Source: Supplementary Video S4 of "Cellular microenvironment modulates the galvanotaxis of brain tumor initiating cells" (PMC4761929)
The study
The authors culture patient-derived glioblastoma cells in a microfabricated chip, apply a direct-current electric field through Ag/AgCl electrodes, track single cells by time-lapse, and test inhibitors of signalling and cytoskeletal molecules.

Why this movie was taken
It belongs to the drug tests on a flat surface. GBM612 cells (proneural subtype) sit on a poly-L-ornithine/laminin coating and are treated with LY294002, a PI3K inhibitor (50 µM in the paper, given at least three hours before the experiment). Single panel, greyscale transmitted-light view, no fluorescent marker. The arrow marks the field, 1 V/cm, pointing from the anode (+, right) to the cathode (-, left). The printed clock runs from 00:00 to 09:00; it is labelled MM:HH but is most likely hours:minutes, so 9 h over 109 frames, about 5 min apart. Scale bar 100 µm. No untreated control is shown in this movie.

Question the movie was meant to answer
With PI3K inhibited, how do the cells move and orient in the electric field, and do they show any directional preference?

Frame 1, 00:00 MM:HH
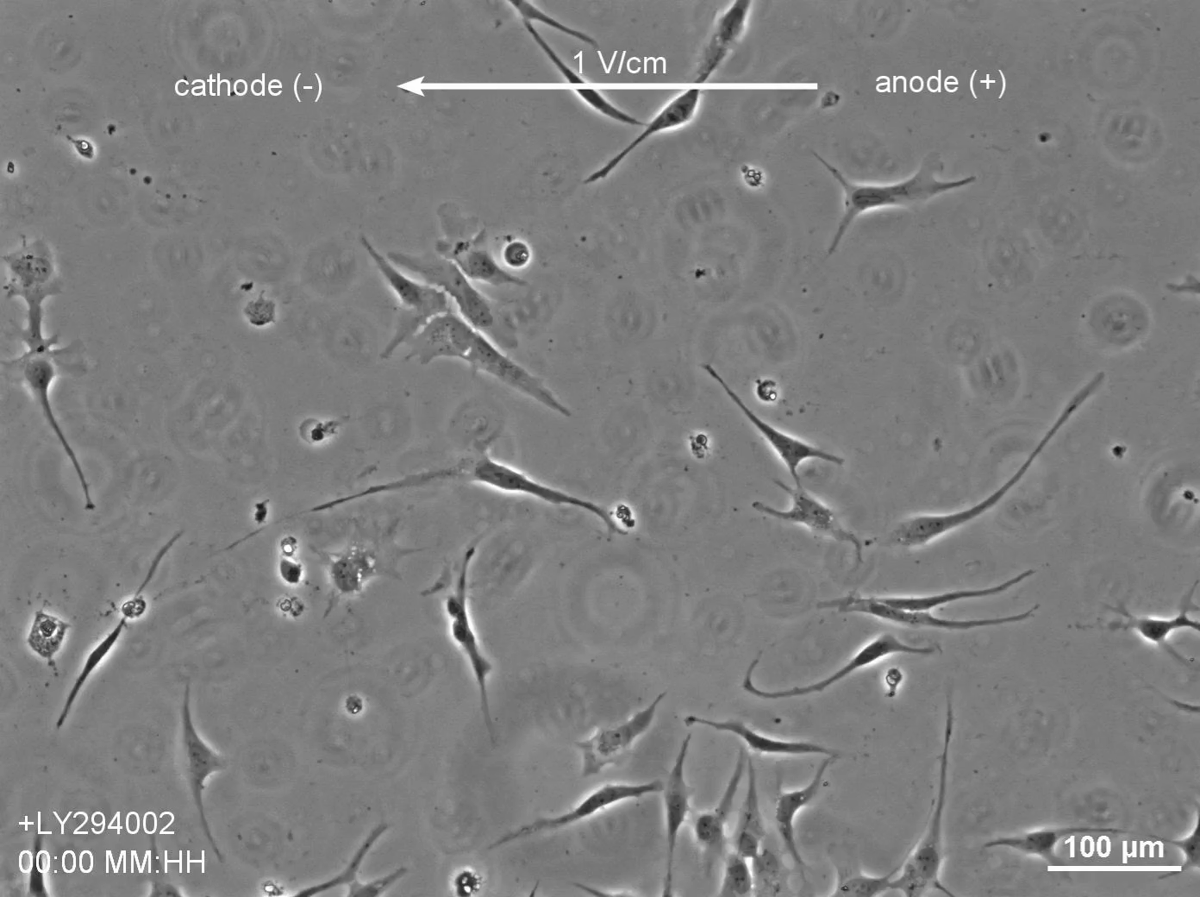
These are patient-derived glioblastoma cells crawling on laminin, which they grip mainly through integrins. In migrating cells generally, actin polymerisation pushes out a leading process, new adhesions anchor it, and myosin contraction hauls the cell body forward and retracts the tail. PI3K makes the membrane lipid PIP3, which helps recruit Rac activators and Akt and so reinforces one front over competitors. In other cell types, a direct-current field is thought to bias this polarity by redistributing charged membrane proteins or altering ion fluxes, with PI3K often relaying the signal; whether cells head for cathode or anode depends on cell type and substrate. Here LY294002 should have lowered PI3K activity for hours already, though at 50 µM it also hits mTOR, CK2 and other kinases, so any effect is not purely PI3K.

At the start the cells remain attached and polarised despite the drug: most are spindle-shaped, many with one or two long, thin processes, and a few are multipolar or more broadly spread. Their long axes point in many directions, with no obvious common alignment to the field. Some touch neighbours, so contact could also steer them. Scattered small, rounded, granular bodies are probably dying cells or remnants. One frame cannot reveal migration direction or which end leads.

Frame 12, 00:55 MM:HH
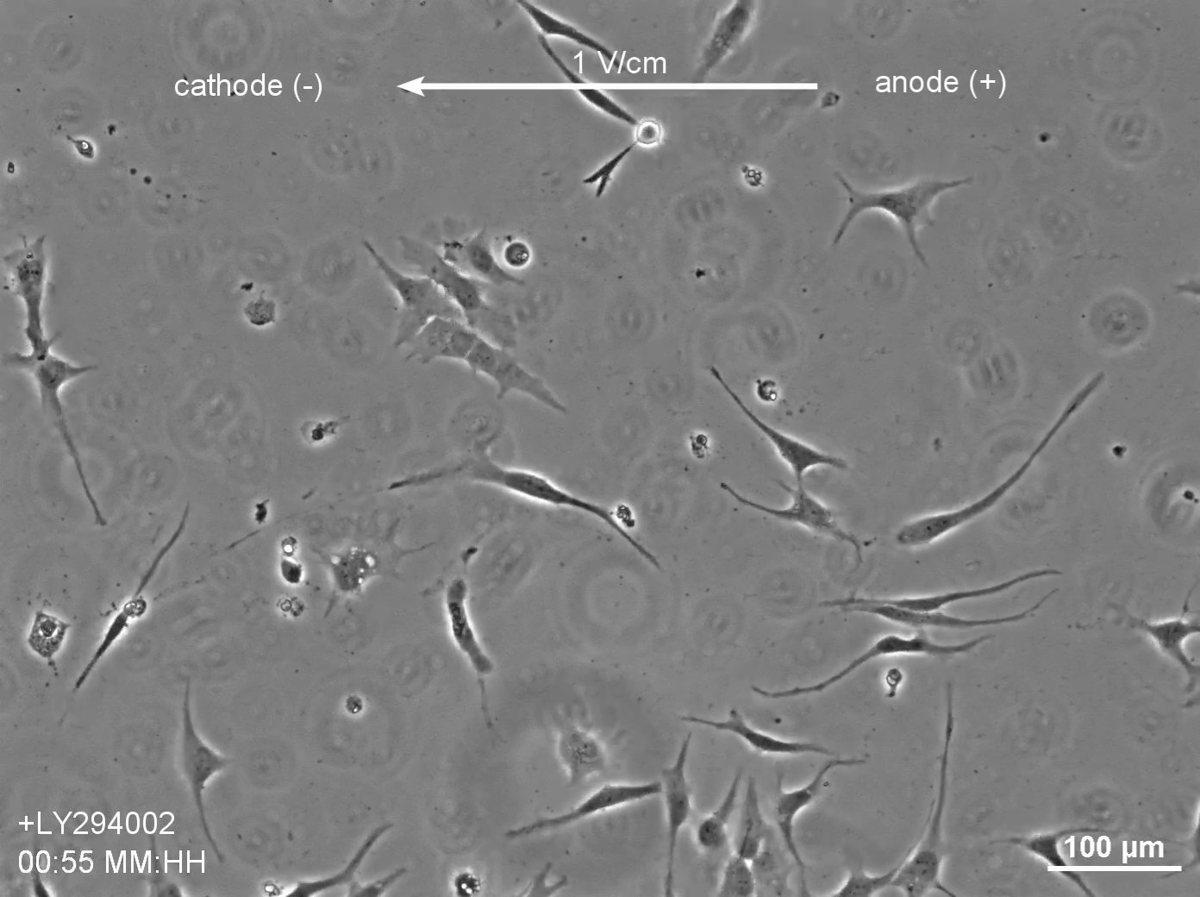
The cells are still remodelling their fronts and tails, so PI3K inhibition has not frozen the actin and adhesion machinery. The long bipolar cell near the centre withdraws its cathode-side process by tens of micrometres while its opposite process grows past a granular body, and its soma shifts slightly anodeward. Several spindle cells nearer the anode also lengthen their anode-side processes, one by about 40 µm. But one of their neighbours extends toward the cathode, and most cell bodies barely move. This hints at an anodal bias, but process growth is not net migration, and some of these cells already pointed along the field axis.

Near the top of the field, one spindle cell rounds into a refractile sphere within about half an hour, while its slender process stays attached and forks. This is probably mitotic rounding, in which cortical tension rises as adhesions weaken, though retraction or early death remains possible. No division is visible yet, and the persisting process suggests partial anchorage.

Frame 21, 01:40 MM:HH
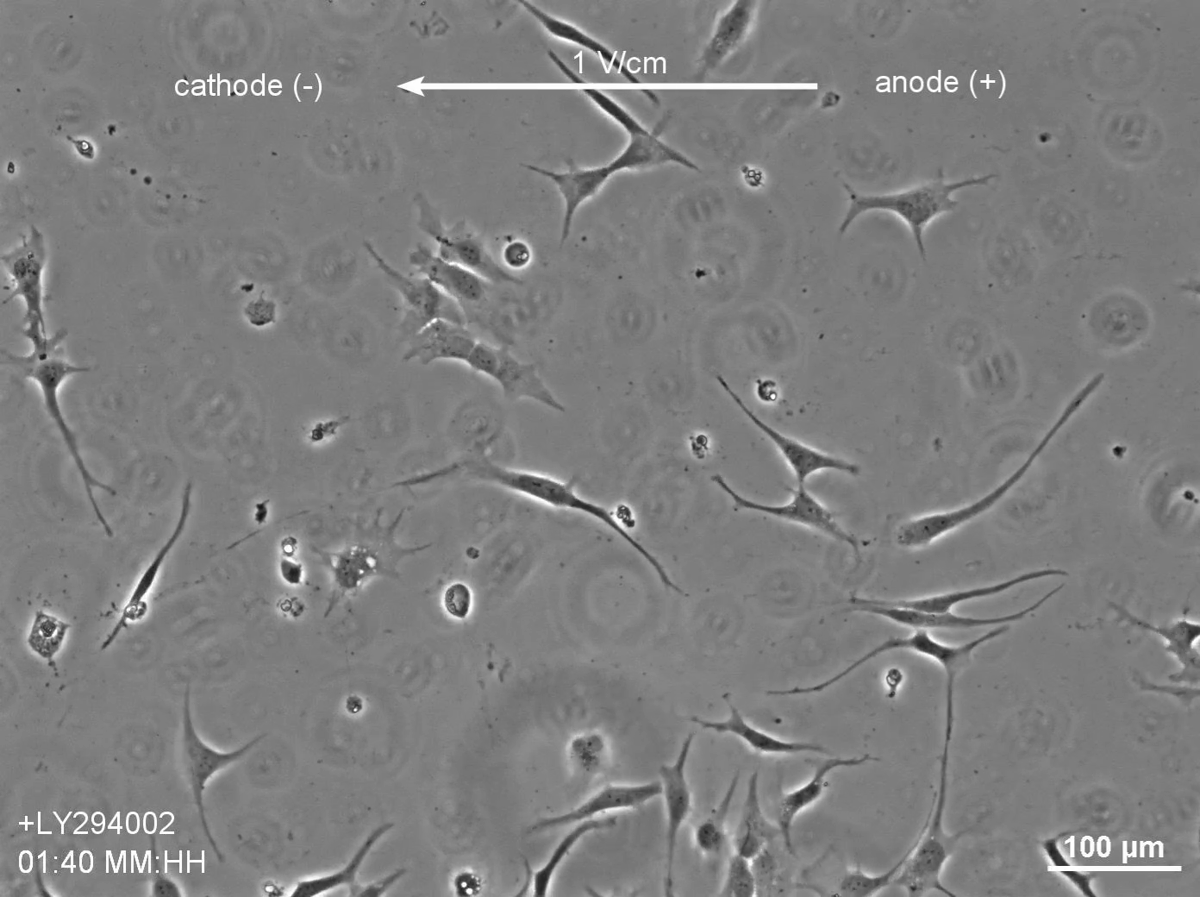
The rounded cell near the top was in mitosis, confirming the earlier suggestion, and it has now divided. It draws in its forked process by 01:10, becomes a blebbing two-lobed body by 01:20, and spreads as two daughters by 01:40. Presumably an actomyosin ring split the cortex, then Rac- and Arp2/3-driven protrusion and new integrin adhesions flattened the daughters. LY294002 therefore has not blocked division or rapid re-spreading in this cell. One daughter sends processes cathodeward, while the other contacts a neighbour, so division geometry and contact may outweigh the field here.

Elsewhere the anodal bias strengthens modestly. The central bipolar cell lengthens its anode-side process by about 30 µm; the stacked spindle cells pull in their cathode-side ends, and the lowest moves its soma anodeward by a similar distance, into contact with another cell's process. The long curved cell stays put. Below centre, a spindle cell rounds by 01:40, either entering mitosis or dying.

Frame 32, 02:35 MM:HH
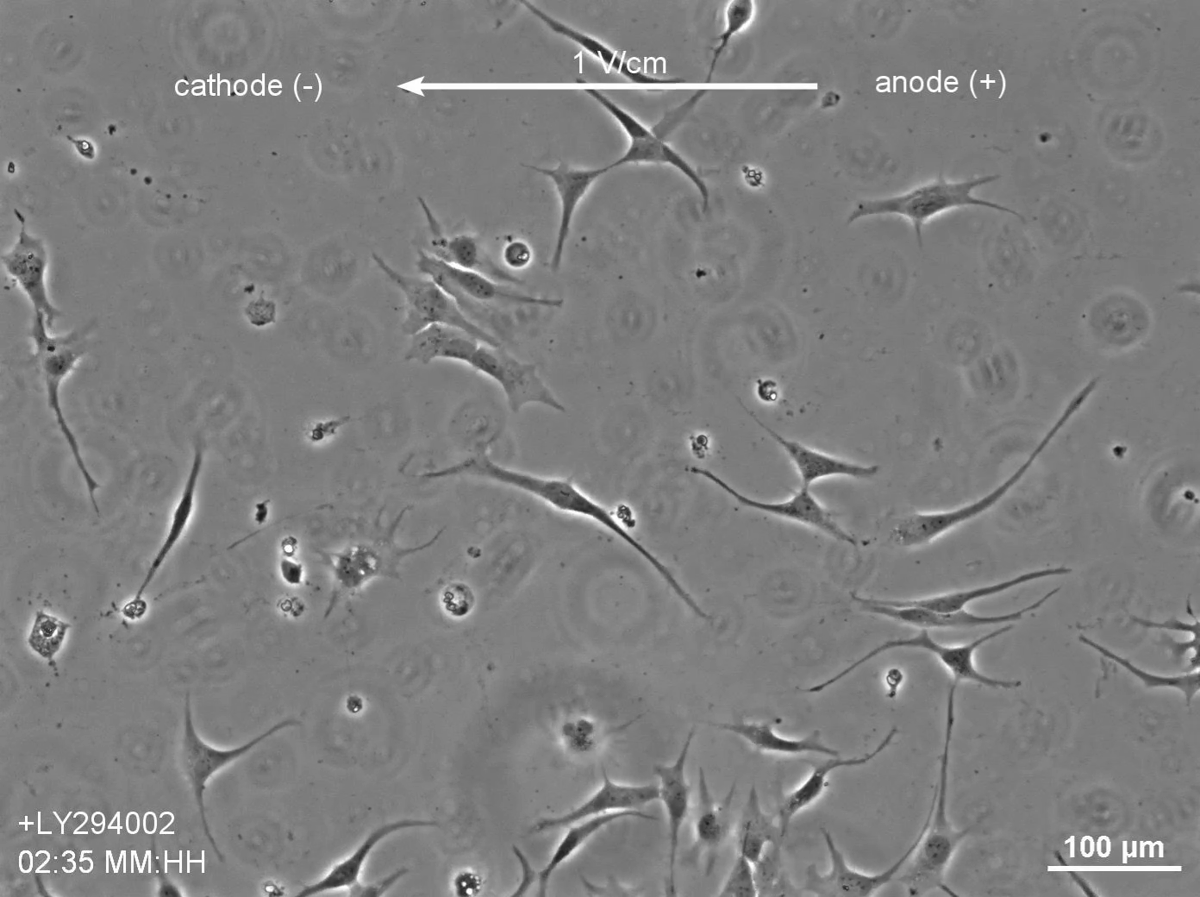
The anodal bias is now reaching cell bodies. The central bipolar cell withdraws its cathode-side end and extends its opposite end by roughly 20 µm each, carrying its soma along. The lowest stacked cell does likewise and adds a new anode-facing process. Such paired changes suggest front adhesion and rear release remain coordinated under LY294002. One cell in the upper cluster and several others elsewhere also lengthen anodeward.

The response is not uniform: a cell entering at the anode edge extends toward the cathode, and the lower member of the V-shaped pair lengthens its cathode-side process. The thin spindle near the cathode instead glides along its own steep axis. Residual PI3K or parallel pathways could sustain the bias; in fish keratocytes, PI3K inhibition redirects cathode-seeking cells anodeward, but without an untreated control, a reversal cannot be claimed here.

The cell that rounded below centre has not divided after 55 minutes and becomes vesiculated, so death now looks likelier than mitosis.

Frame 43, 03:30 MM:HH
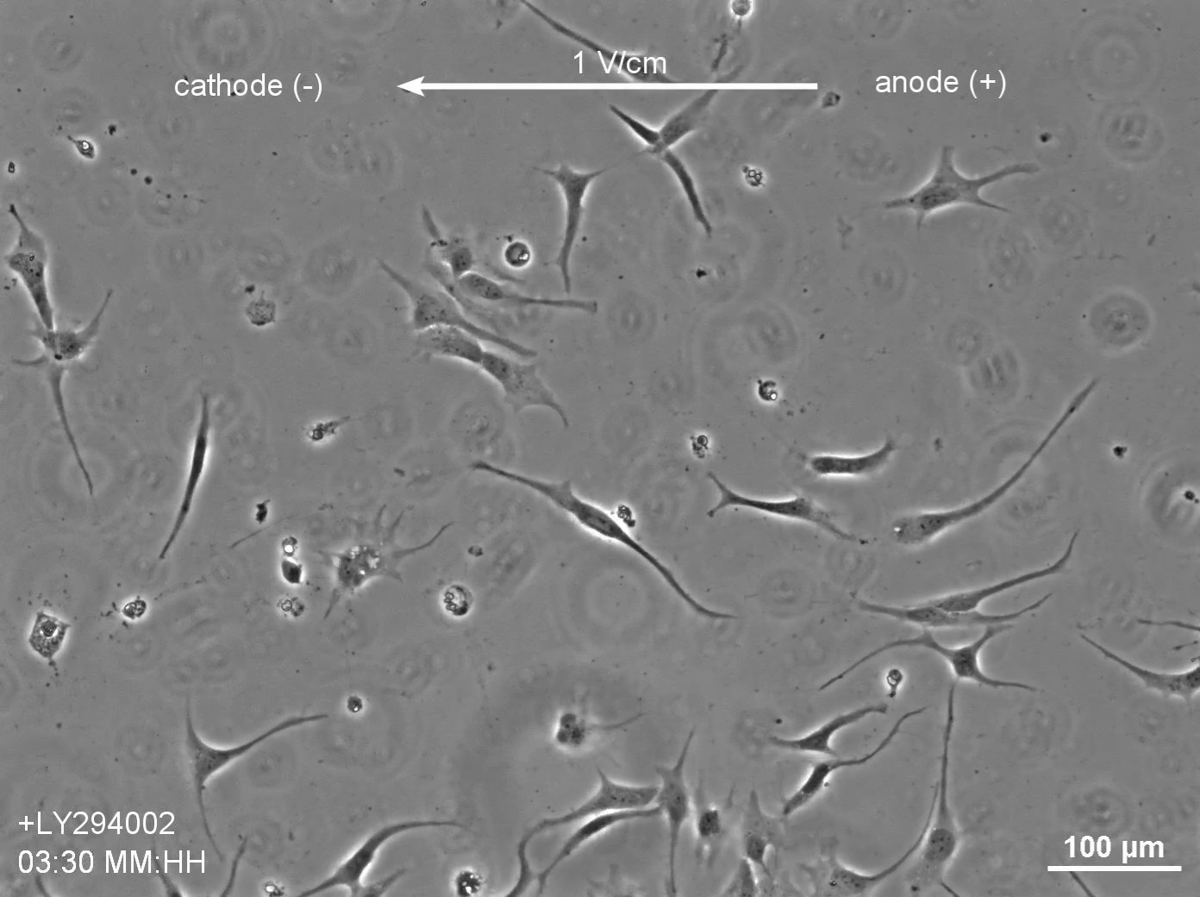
The anodal bias now looks more like true migration, because several cells advance their fronts, bodies and rears together. The clearest is the short spindle below the stacked cells. Around 02:45 it sprouts a new anode-facing branch, which outgrows and replaces the process touching its neighbour, while the rear releases and the soma advances about 40 µm. This suggests that a cell under LY294002 can still select a new front, probably through local Rac–actin feedback with residual PI3K or parallel signals.

Near the top, the undivided spindle beside the recent division threads its soma past the upper daughter and toward the anode, while that daughter's own body starts to move off along a separate process. The central bipolar cell retracts its rear by about 40 µm but gains only about 20 µm in front, so detachment probably came in a burst as myosin tension overcame adhesion.

In the V-shaped pair, the upper cell breaks contact between 03:10 and 03:20, shortens and moves anodeward. Its partner's cathode-side tip pulls back and widens while its soma edges slightly cathodeward, so its polarity remains unsettled. At the upper edge a cell rounds into a sphere on retraction fibres, probably entering mitosis. The long curved cell stays put. The rounded body below centre has neither divided nor respread, further favouring death.

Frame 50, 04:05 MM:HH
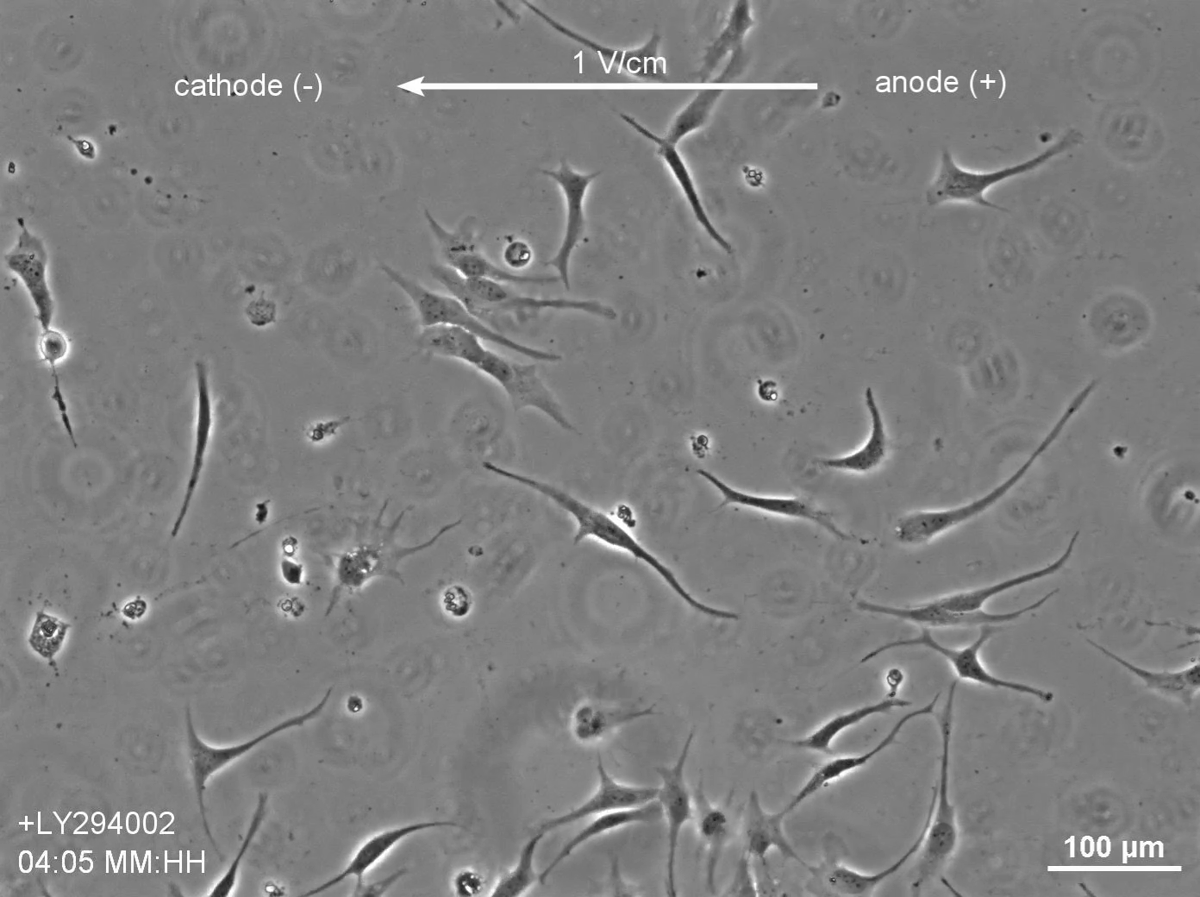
Several cells are consolidating polarity toward the anode. The multipolar cell near the upper anode side strengthens one process: its front advances and its rear retracts by about 30–35 µm each, while side processes shrink. This fits one Rac–actin front outcompeting others while myosin clears the rear, despite LY294002. The lowest stacked cell also draws in its cathode-side tail by about 30 µm and advances, while the upper cluster mainly lengthens anodeward.

Direction remains variable. The upper member of the former V-shaped pair bends and grows a process across the field, its partner re-extends cathodeward, and the thin spindle glides along its steep axis.

Near the cathode edge, a branched cell touching a neighbour rounds between about 03:50 and 04:00, leaving a thin, beaded process. Mitotic rounding is likely, but no division is visible. At the upper edge, the refractile cell flattens again from 03:35 after about 50 minutes as a sphere. That fits the end of a mitosis whose other daughter lies outside the view, though simple re-adhesion is possible.

Below centre there are two different rounded cells. The one judged dying remains a fixed, vesiculated sphere. Nearer the lower edge, a dark lobed cell, which was spread at the start and contracted early, keeps a thin process toward the anode, so it is probably alive but poorly attached.

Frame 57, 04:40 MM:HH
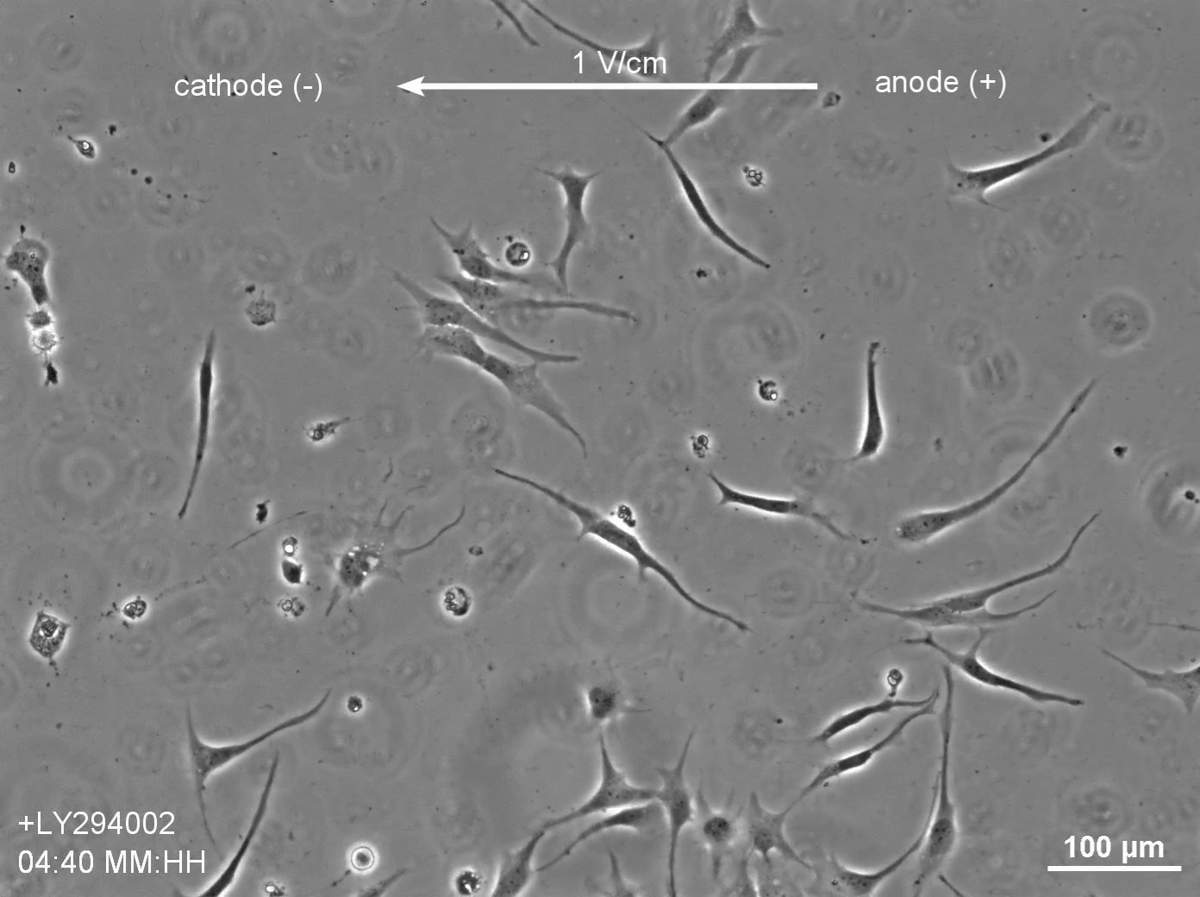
Polarised migration toward the anode continues under LY294002, mostly in cells that already had an anode-facing front. The spindle below the upper pair advances its front by about 30 µm and its rear by about 25 µm. The branched cell nearer the anode moves its front about 25 µm while its opposite process withdraws at least 30 µm, fitting myosin-driven rear release. The central bipolar cell advances only about 10 µm and buds a small side process. The upper member of the former V-shaped pair straightens, extends about 35 µm across the field and retracts its cathode-side foot; its partner pulls back its cathode-side tip, undoing its earlier extension. Strong intrinsic polarity can evidently outweigh the field cue.

Near the cathode edge, the rounded cell draws in its beaded process and by 04:40 becomes a ragged, two-part body, probably a cell in cytokinesis. A spindle at the lower edge rounds between 04:05 and 04:20 and stays refractile, with a dark band across its middle that looks like chromosomes aligned at metaphase: mitosis, though still undivided. The dark lobed cell nearby shortens its anode-facing process without net progress.

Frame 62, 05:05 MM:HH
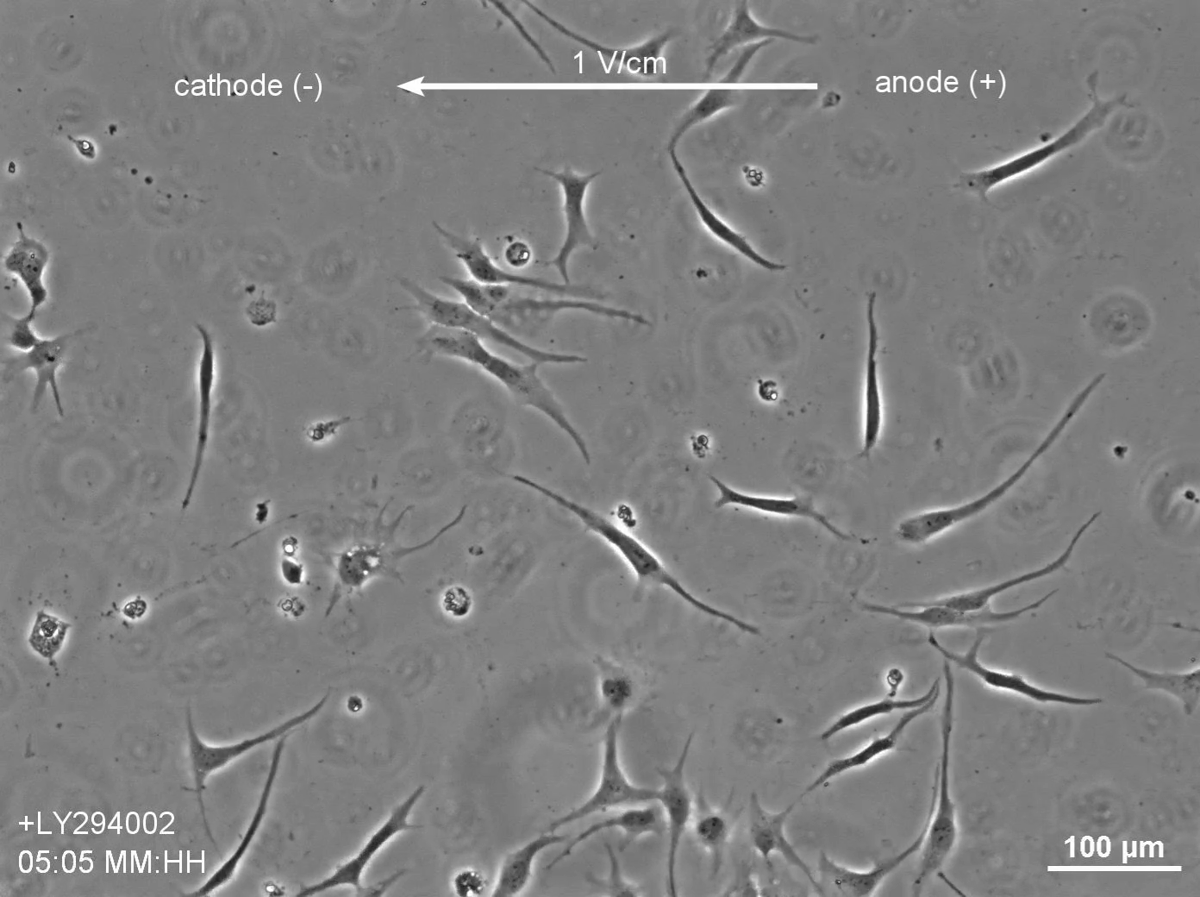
Two cells complete mitosis and regrip the laminin under LY294002. Near the lower edge, the rounded spindle cleaves into two equal refractile halves at 04:45, and both sprout processes by 04:50. By 05:05 it has yielded two elongated daughters still joined end to end; the anode-side one already leads with a forked, anode-facing front. The whole change from cleavage to spread cells takes about 20 minutes, so cortical ring closure, re-adhesion and actin protrusion all still work quickly. At the cathode edge, the ragged body flattens into two daughters: a compact one against its neighbour and a star-shaped one with several processes, so no single front has yet won.

Interphase cells keep drifting anodeward. The central bipolar cell, the spindle below the upper pair and the branched cell nearer the anode each shift front and rear by roughly 10–20 µm, continuing coordinated adhesion and release. The upper anode-side cell forks its leading tip, probably as two actin-rich fronts compete. The upper member of the former V-shaped pair extends about 40 µm across the field, again following its own axis.

